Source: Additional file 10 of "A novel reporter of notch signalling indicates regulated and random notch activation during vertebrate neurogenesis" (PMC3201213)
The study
The authors build a fluorescent reporter of Notch signalling and use it to follow single neural progenitors in cultured slices of chick embryo neural tube (spinal cord), including around cell division.

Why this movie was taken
It is a control for the reporter. Embryos were electroporated at stage HH8-HH11 with two plasmids, both driven by the same constitutive CAG promoter rather than the Notch-responsive one. One encodes VNP (shown green), a nuclear Venus protein with a PEST degradation sequence and the Hes5-1 3'UTR in its mRNA. The other encodes CherryNLS (red), a nuclear mCherry without these elements. Slices were filmed on a wide-field microscope, starting 4 or 12 h after electroporation (which is not stated for this movie). Single panel; each frame is a maximum intensity projection. Basal is left, apical right. Blue dots mark the followed cell lineage. The printed clock runs from -06:00 to 13:00 hours, about 10 min per frame; what time zero marks is not stated, though the study uses mitosis as its time reference. No scale bar.

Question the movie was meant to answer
How do the green and red signals in the electroporated cells, especially the marked lineage, behave over time relative to each other?

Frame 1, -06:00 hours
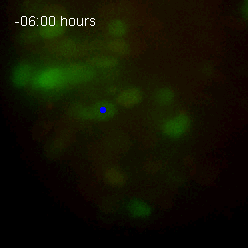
The chick neural tube is a pseudostratified epithelium: each progenitor spans it from basal to apical, and in other work its nucleus travels along that axis with the cell cycle, dividing at the apical surface. Here scattered progenitors have taken up two plasmids, so the nuclei we see are a mosaic within unlabelled tissue. The same CAG promoter drives both proteins, so Notch should not control their transcription directly. VNP carries a PEST sequence that speeds its destruction, and its Hes5-1 3'UTR is expected to make the mRNA short-lived, so its level should follow recent synthesis. CherryNLS lacks both elements and should persist and accumulate. The control asks whether VNP, under constant drive, holds steady or changes by itself, notably around division.

At this point, VNP dominates in most labelled nuclei, while CherryNLS is weak and shows clearly in only a few mixed nuclei, one just apical to the marked cell. Expression is probably still young, with Venus maturing faster than mCherry, though display scaling could contribute. VNP brightness differs widely between cells, as unequal plasmid uptake would produce. The marked progenitor expresses VNP modestly, and its nucleus lies well away from the apical side, single and undivided, consistent with interphase.

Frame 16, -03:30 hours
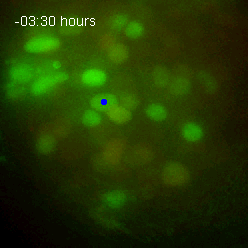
The progenitors are still building up reporter. VNP rises in most labelled nuclei, including the marked one, which gains about half again over its surroundings, and the neighbour just basal to it, which starts dim and becomes one of the brightest. With a constitutive promoter, this fits a ramp-up after electroporation rather than Notch activation. VNP is unstable, so its climb suggests synthesis still outpaces degradation, though much of the general brightening is out-of-focus light. CherryNLS also rises, but more weakly and mainly in the mixed nuclei. mCherry's slower maturation, about an hour in bacteria [PMC3796512], can add a lag, but a stable protein should in any case keep building up for many hours.

The marked nucleus makes little net apical progress and stays single, so it probably remains in interphase. Its earlier basal "tail" resolves into a separate neighbouring nucleus.

Nearer the apical side, one VNP nucleus becomes two of similar brightness between -06:00 and -05:50, probably by division, although overlapping nuclei could have separated. Both stay bright; one shifts basally, as expected for a daughter nucleus returning, while the other stays apical. Compact bright bodies appear among the basal cells and may be fragments of a dying cell.

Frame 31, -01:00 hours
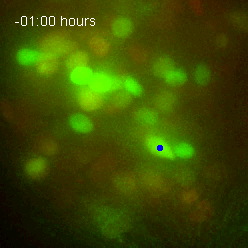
The marked progenitor now commits to apical migration. Its nucleus creeps until about -01:50, then travels about two nuclear diameters by -01:10, with a tapered apical end. This fits the rapid, persistent pre-mitotic (G2) movement seen in zebrafish retina, which lasts 5 to 30 minutes and is driven mainly by actomyosin [PMC2791877], with the nucleus probably squeezing between neighbours. It then halts beside a VNP nucleus already lying apically and stays single, so division has not begun.

A brighter VNP nucleus appears to run ahead of it: it leaves the basal side, tapers apically, then becomes a broad, dimmer round signal by -01:50. Two compact, separating nuclei follow. Probably the cell rounded for mitosis, VNP spread through the cytoplasm as the nuclear envelope broke down, and the daughters reimported it; crowding in the projection leaves their identity uncertain.

The marked nucleus roughly doubles both VNP and CherryNLS over its surroundings, and mixed nuclei become more numerous basally. CherryNLS is thus building up, as expected for a stable protein. Under constant drive, VNP has not fallen as this cell nears probable mitosis.

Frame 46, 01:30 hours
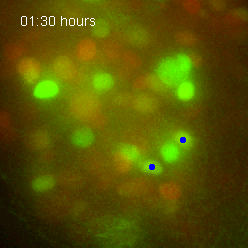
The marked progenitor has divided. Near the apical side at -00:10 its compact signal gives way to a faint, diffuse one trailing basally, as expected if nuclear envelope breakdown let the reporters spill into the cytoplasm and basal process. At 00:00 the cell is a dim, rounded body, and by 00:10 two daughters are marked, so time zero probably marks this mitosis. Between 00:40 and 00:50 the apical daughter's mark crosses a bright VNP neighbour, and by 01:00 a mixed nucleus emerges on its far, apical side. The daughter probably slid over or under that neighbour, but its identity is briefly hidden. At 01:30 the neighbour lies between the sisters.

Both daughters carry VNP and CherryNLS at modest levels. In the cleaner, basal one both are roughly half the parent's, as partition into two cells would give; the neighbour's glow inflates the apical one, so no sister asymmetry is shown.

Other progenitors appear to repeat the sequence. A tapered VNP nucleus becomes a broad, dimmer sphere by -00:20, elongates at 00:00 and yields two nuclei by 00:10. Another bright VNP nucleus moves apically and swells near the apical side by 01:20. CherryNLS is now more prominent in many nuclei, consistent with accumulation, while VNP remains strong in the brightest.

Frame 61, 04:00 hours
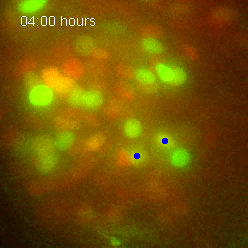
The marked sisters return their nuclei basally, as expected for early G1, but on different schedules. The basal one moves first, until about 02:30, then stalls and slips back slightly. The apical one lingers until about 02:50 and shifts basally mainly by 03:40, so the sisters first draw apart to nearly three nuclear diameters and then close up again. Part of this displacement is the tissue itself shifting basally. In chick neural tube slices, early G1 nuclei likewise either stay near the lumen or leave it rapidly, including in proliferating progenitors [PMC6051746], so staggering need not mean different fates; crowding may contribute. The bright VNP neighbour no longer lies between them. The sisters still look alike: both gain CherryNLS, to about the parent's level, while VNP stays near its post-division level without a clear rebound.

The cell that swelled near the apical side resolves into compact, very bright VNP nuclei by 02:00 to 02:20, supporting mitosis. Nuclei from this cluster elongate and spread basally, as if squeezing between neighbours.

CherryNLS keeps accumulating: several basal nuclei become strongly positive. The brightest VNP nucleus there shows no gain beyond the rising haze around it. The shifting balance therefore probably reflects protein stability, without requiring a change in Notch.

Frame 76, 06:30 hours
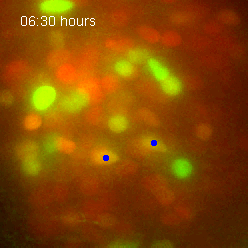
The lineage is probably in G1, with the sisters still out of step. The basal sister's stall was only a pause: its nucleus advances until about 04:30, slips back until about 05:20, then moves on, gaining roughly a nuclear diameter on the tissue. The apical sister tapers apically, as if squeezed between neighbours, but its slow basal creep is no greater than the tissue's own shift. The sisters therefore draw apart again.

Both sisters shift in balance with no VNP rebound, mainly by losing VNP: over its surroundings VNP falls by about a third in the apical sister, while its CherryNLS stays level. This fits a short-lived protein whose synthesis is waning beside a stable one that persists; focus or bleaching may add to it. The basal sister looks more CherryNLS-rich, but it moves onto a CherryNLS-positive neighbour, so overlap in the projection could create this difference.

Among unmarked cells, a strongly mixed basal nucleus turns more CherryNLS-rich as it moves apically, and a VNP nucleus beside it dims. The brightest basal nucleus keeps intense VNP, so the balance shifts at different rates. One apical nucleus remains almost purely VNP and loses little, probably because it received or expresses little CherryNLS plasmid.

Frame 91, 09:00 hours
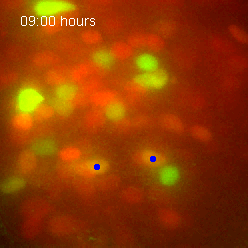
The marked sisters have largely paused their basal return. The basal nucleus ends slightly more basal, but neighbours shift about as far, so this is mostly tissue movement. The apical one moves apically until about 07:20, basally until about 08:40, then back, ending close to where it began. Such back-and-forth motion resembles the largely random nuclear movement of interphase progenitors in zebrafish retina [PMC2791877]. Neither divides, consistent with continued interphase. The CherryNLS-rich nucleus overlapping the basal sister now lies just basal to it, so the earlier apparent sister difference probably came largely from overlap. Both still mix modest VNP with CherryNLS, without a clear VNP rebound.

Around them, the balance keeps tilting. A mixed nucleus basal to the lineage becomes strongly CherryNLS-rich, and several basal VNP nuclei fade, as expected when unstable VNP turns over while CherryNLS persists. The almost pure VNP nucleus persists, while the brightest basal one is too saturated to judge, though it develops an apical taper, perhaps preparing to migrate.

A broad basal VNP signal resolves into two nuclei, more likely overlapping cells separating than a division so far from the apical side. Elsewhere, a VNP nucleus elongates apically around 07:20 and appears to squeeze between brighter neighbours.

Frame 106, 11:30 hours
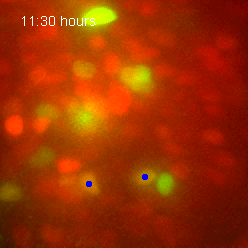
A strongly VNP-expressing progenitor runs apically and probably enters mitosis. Its saturated nucleus, whose taper hinted at migration, creeps forward until 11:00, then advances sharply by 11:30 and loses its sharp outline, leaving a broad, dim VNP signal. This matches rapid pre-mitotic movement followed by nuclear envelope breakdown, as inferred for earlier cells, but it is still short of the apical side and no daughters are visible, so defocus remains possible. On the way it overtakes a CherryNLS-rich nucleus, left behind basally, so their temporary mixed appearance was overlap, not reporter gain. Another very bright VNP nucleus also moves apically but stays compact.

The marked sisters stay single and similar, dimly mixed, drifting slightly basally, much of it with the tissue. VNP still shows no rebound. In unmarked cells the drift continues: a VNP-rich apical pair becomes more mixed and the VNP nucleus beside the apical sister dims. One basal nucleus turns nearly pure CherryNLS partly because its bright VNP neighbour's glow has moved away.

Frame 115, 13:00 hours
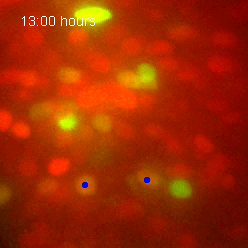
The presumed mitotic progenitor gives no clear division, but its VNP signal no longer stays in one piece. From about 12:00 the broad, dim signal separates into a part that condenses, sharp by 12:30, into one small, intense body drifting basally, and a fainter, diffuse patch left more apically that fades by 13:00. Two daughters at different depths, only one in focus, could look like this, and mitosis in the chick neural tube can begin away from the apical side [PMC6051746]. A dying cell condensing and leaking, or focus change alone, could also explain it. The dim mixed nucleus emerging apical to the body is a poor match for a sister.

The marked sisters remain single and similar at 13 hours, with weak VNP mixed with CherryNLS and no VNP rebound. A faint VNP patch beside the basal sister around 12:00-12:30 is transient, probably another cell passing through the projection. The nearly pure VNP neighbour separates apically without gaining CherryNLS.

Overall, the Notch-independent drive produces no clear sister asymmetry here. In the sisters CherryNLS is level while VNP sinks, so differing protein stability under waning synthesis, with plasmid dose varying between cells, probably explains the shift better than maturation, which takes only about an hour for mCherry in bacteria [PMC3796512].

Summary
Neural progenitors move their nuclei between the basal and apical sides of the epithelium with the cell cycle. Here mosaic progenitors make two proteins from one constitutive promoter: unstable VNP, which should track recent synthesis, and CherryNLS, which should persist. VNP dominates at -06:00 and rises by -03:30, consistent with expression ramping up after electroporation. The marked nucleus creeps, then runs about two nuclear diameters apically between -01:50 and -01:10, probably in G2, and carries strong VNP and some CherryNLS at -01:00. Its signal becomes diffuse at -00:10, as expected when the nuclear envelope breaks down, the cell is round at 00:00, and two daughters are marked by 00:10. They move basally at different times: the basal one keeps gaining on the tissue until about 06:30, while the apical one does little more than drift with it after 04:00. By 04:00 both are dimmer in VNP than the parent, and by 13:00 both are single, similar and dimly mixed. Across the tissue CherryNLS comes to dominate many nuclei, probably through its accumulation and persistence while VNP turns over, perhaps helped by plasmid dilution or waning expression. mCherry maturation takes about an hour in bacteria [PMC3796512], so it could delay CherryNLS but not by itself explain a shift lasting many hours.

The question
Largely answered for this lineage. VNP and CherryNLS both rise before division, roughly doubling in the parent over its surroundings between -03:30 and -01:00. Both drop at division, to about half the parent's level in the basal sister, where the view is clearer. CherryNLS then regains about the parent's level by 04:00 while VNP holds without rebound; afterwards VNP falls by roughly 40 to 50% by 13:00 in both sisters, while CherryNLS stays roughly level over the rising haze. The late shift toward CherryNLS in the sisters is thus mainly VNP loss, not CherryNLS gain, and shows no clear sister asymmetry. Constant drive therefore does not hold VNP level, but it changes similarly in both daughters. In the study's Notch-reporter movies, by contrast, VNP switches on hours after division in one sister only, or in the two at different times; protein turnover alone would not be expected to produce that. The limits are a single lineage, saturated and overlapping nuclei in a wide-field projection, the apical sister being briefly hidden by a bright neighbour, and unknown display scaling and bleaching. Sister similarity is clearer than absolute VNP kinetics.

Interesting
1. The sisters move basally on staggered schedules: the basal one leads until about 02:30, the apical one shifts mainly from 02:50 to 03:40, and by 09:00 they lie almost three nuclear diameters apart. Slow and fast departures both occur among proliferating chick progenitors [PMC6051746], so this need not mean different fates. The timing is fairly certain, the cause unknown. Tracking many sister pairs with a membrane label and a neuronal marker would test crowding against fate.

2. A round, nearly pure VNP nucleus can be followed near the apical side from -05:50, when it appears as one of a probable pair of daughters, to 13:00. Over about 19 hours it does not visibly divide or gain CherryNLS, whereas the cycle in older (HH17) chick neural tube lasts about 12 hours [PMC6051746]. It probably received little CherryNLS plasmid; staying apical could reflect a long or arrested cycle, perhaps from slice culture. Its persistence is fairly certain, its state is a guess. A cell-cycle reporter and a single plasmid encoding both proteins would help.

3. A very bright VNP nucleus tapers apically (09:00), turns broad and dim (11:30), then from about 12:00 gives a condensing, intense body and a separate diffuse patch. It could have divided with one daughter out of focus, be dying, or merely be changing focus. Confidence is low; a caspase reporter, chromatin label and confocal stacks would decide.

